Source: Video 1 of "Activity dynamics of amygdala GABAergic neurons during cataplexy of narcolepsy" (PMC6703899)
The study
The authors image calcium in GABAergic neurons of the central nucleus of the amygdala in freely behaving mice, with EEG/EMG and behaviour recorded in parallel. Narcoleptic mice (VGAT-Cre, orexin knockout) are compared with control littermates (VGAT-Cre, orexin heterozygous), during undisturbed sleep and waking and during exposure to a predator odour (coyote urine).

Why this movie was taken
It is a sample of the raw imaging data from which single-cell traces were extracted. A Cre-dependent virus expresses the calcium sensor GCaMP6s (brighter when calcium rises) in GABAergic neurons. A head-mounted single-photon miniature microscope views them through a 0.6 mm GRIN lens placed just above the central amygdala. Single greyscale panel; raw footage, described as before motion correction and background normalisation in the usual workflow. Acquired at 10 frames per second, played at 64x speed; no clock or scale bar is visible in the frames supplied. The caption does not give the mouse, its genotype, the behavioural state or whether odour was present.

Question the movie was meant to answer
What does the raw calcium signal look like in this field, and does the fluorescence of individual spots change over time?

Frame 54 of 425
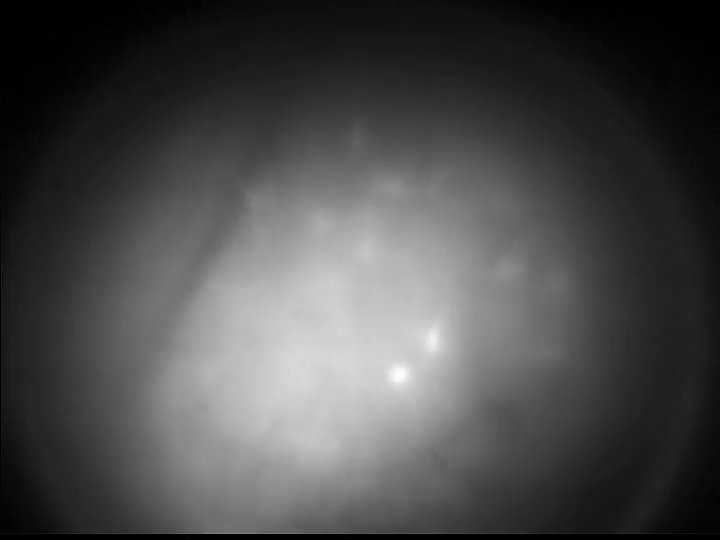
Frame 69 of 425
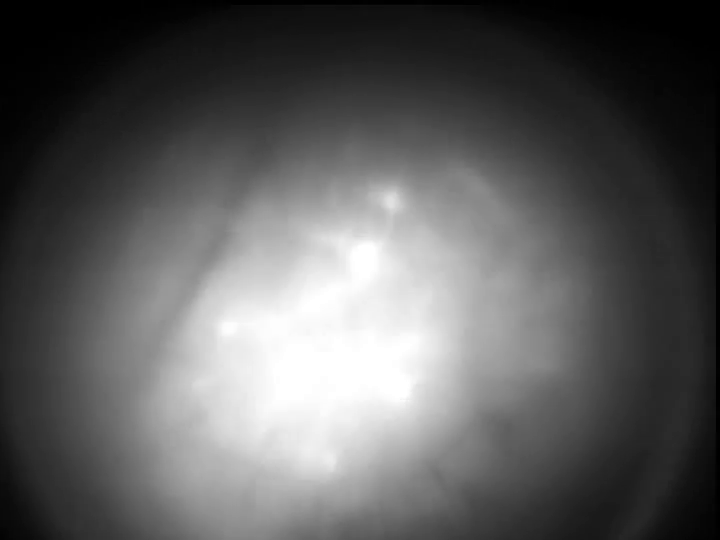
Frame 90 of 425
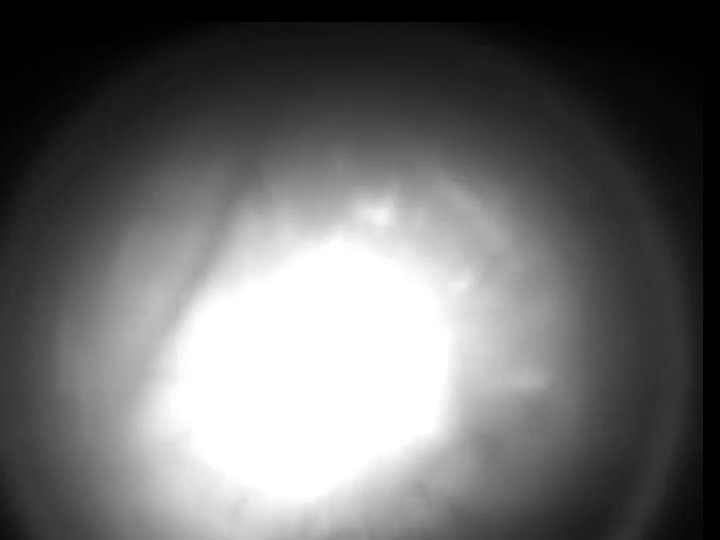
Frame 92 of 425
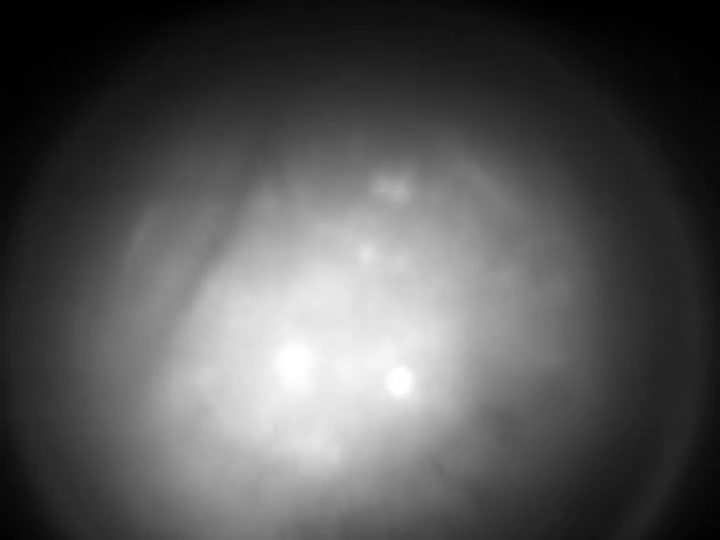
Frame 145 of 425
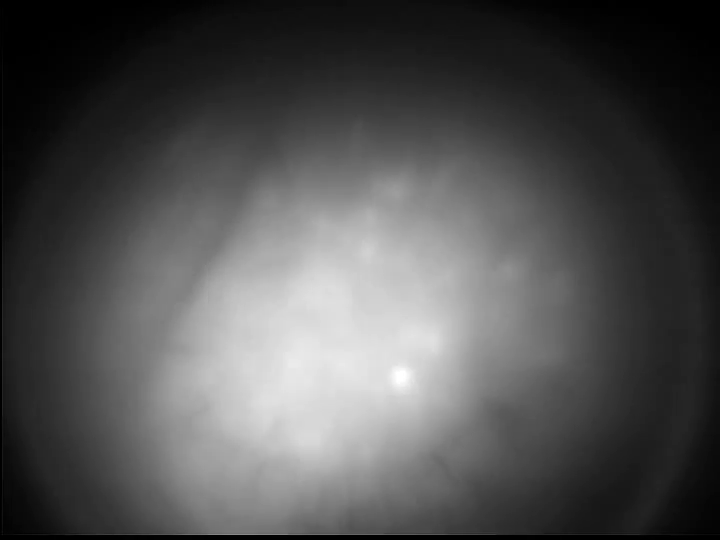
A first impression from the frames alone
Saturating field-wide surges start with cell activation but scale almost equally out to the rim. Seen: at 69 the glow surges as the upper neuron, cluster and vessel soma appear, and by 90 the centre is saturated. Notes record another saturation with the same cells at 285. The rim rises almost in proportion, which fits stronger light or scattered fluorescence. The repeated coincidence with selective cell activation favours a neural contribution. Inference: the glow may be summed neurite calcium, possibly from inputs, neuropil or synchronous deep cells. The return at 205 without saturation shows that cell activity and glow can separate.

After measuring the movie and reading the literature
Whole amygdala view brightens; cause still unproven
In one recording the whole view of calcium-sensor-bearing amygdala neurons brightened by 20-60% in 23 peaks, almost equally out to the lens rim; a single lamp-like gain change does not explain the details and blurred light from unresolved neurons and fibres is the likeliest cause, but the peaks did not coincide with visible cell activation more often than chance.

Sharp neurons in this central amygdala field sit on a broad haze. The first reader saw the haze flare at frame 69, saturate by 90, and favoured a neural contribution because chosen cells lit up at the same time.

That coincidence does not hold up as a count. Of 23 glow peaks, 8 had two or more of 18 tracked spots active; shifted-time controls reach 9 at their 95th percentile, and 6 peaks had none. Glow and active fraction correlate over the movie (r=0.37), but only 0.13, inside the null, without frames 64-97. The upper neuron and cluster do brighten at 69 and 285, yet glow had risen 22% by frame 65 with no scorable spot active. Saturation hides spots at the largest peaks.

The flares are real and nearly proportional. Tissue and rim reached 1.59 and 1.60 times floor at frame 90, 1.26 and 1.30 at 285, 1.21 and 1.20 at 205, with a flat radial profile outside the clipped centre.

The clip holds a trap: although called raw, it is motion-corrected, and shifts follow brightness (r=0.86; 22 of 23 peaks above the median shift). Tissue and lens ring move with the border; undoing the shifts leaves about one pixel. The glow probably steered registration (inference). Whether the published traces carry this is untested.

Is it the lamp? Rim light is probably scatter from the same tissue, so rim scaling cannot decide (inference). A single multiplier must scale all detail alike. Against a real-data surrogate of gain with independent cell activity, 11 of 16 shadows fell outside the band, 8 deeper than expected; without 64-97, 9 of 16 were deeper. Five shadows and four of 16 spots fit plain gain, and one streak looked gain-like. So a single gain change is insufficient, but a partial one remains possible. Axial focus change could also alter contrast and cannot be measured.

Summed light from unresolved cells and neurites remains my leading inference, about 60%. Fig 1E shows sensor in somata and axons. Calcium dependence, behavioural state and genotype are unknown; no link to cataplexy follows.

The paper's figures show cell traces, not field brightness, and its other movies cannot test this. Whole-field neuropil bursts are published for striatal cholinergic cells (PMC6338468), and large backgrounds are known in this method (PMC5871355). What is new is small: the size and uniformity of the surges in one amygdala field, and shifts tied to brightness.

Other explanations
Axial focus change or movement with behaviour, about 20%: focus change would also alter shadow and spot contrast, so the slope test does not exclude it. Against: lateral residual about 1 px and the upper cluster stays bright across frames 69-83 while glow spikes and falls. Axial motion cannot be measured here.
LED, exposure or gain change as the main component with independent cell activity, about 13%: for, equal rim scaling, flat ratio at frame 65, peaks without active spots. Against, 11 of 16 shadows outside the gain surrogate; Methods state a continuous 0.2 mW LED. A partial gain component is not excluded.
Haemodynamics, about 7%: could change vessel shadows; a rise up to 59% is large for absorption (established knowledge, not measured).
Rim scaling does not separate these, because rim light is probably stray light from the same tissue (inference).

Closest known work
Nearest: PMC6338468 (opened, passages). GCaMP6s in striatal cholinergic interneurons through a GRIN lens in freely moving mice: neuropil bursts permeate the whole field, are near-identical across annuli, precede somatic events by about 2 s, interpreted as a mean-field readout. Same: whole-field glow with sparse somata in a genetically defined cell type. Differs: here central amygdala GABA cells, one clip, no slice test, no timing, no demonstrated link to somata.
PMC5871355 (opened, passages): large rapid background fluctuations in one-photon microendoscope data, ascribed to out-of-focus cells, neuropil, haemodynamics and drift, can inflate correlations. This already covers the general phenomenon.
PMC9205633 (opened, passages): Minian removes background before registration and warns of false shift estimates from sparse activity; not the same failure.
PMC7196720 (opened, passages): same group's pipeline in MCH neurons; no field-wide signal in passages read.
PMC9265215: search result only, not opened.
Left as new: only the size and spatial uniformity of such surges in this one amygdala field, and the brightness-linked shifts in the published clip.

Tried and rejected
Lateral head motion as the cause, suggested by borders matching glow: rejected, tissue and ring shift with the border and unshifted frames are nearly still. Directional ratio gradient: an alignment artefact that disappears after unshifting. 'Repeated coincidence favours a neural contribution': not upheld by peak count (8 of 23, null 95th 9). Single-pixel slopes: repeated with neighbourhood extrema and simulated gain, then with a real-data surrogate and with 64-97 removed. Upper-cluster plateau as a gain test: ambiguous through clipping; the right streak looked gain-like. Glow in Videos 3-4: panels normalised. First spot-detection script ran out of memory. No duplicate frames. Playback rate not supplied, so seconds per frame and neuropil-before-soma timing were not tested.

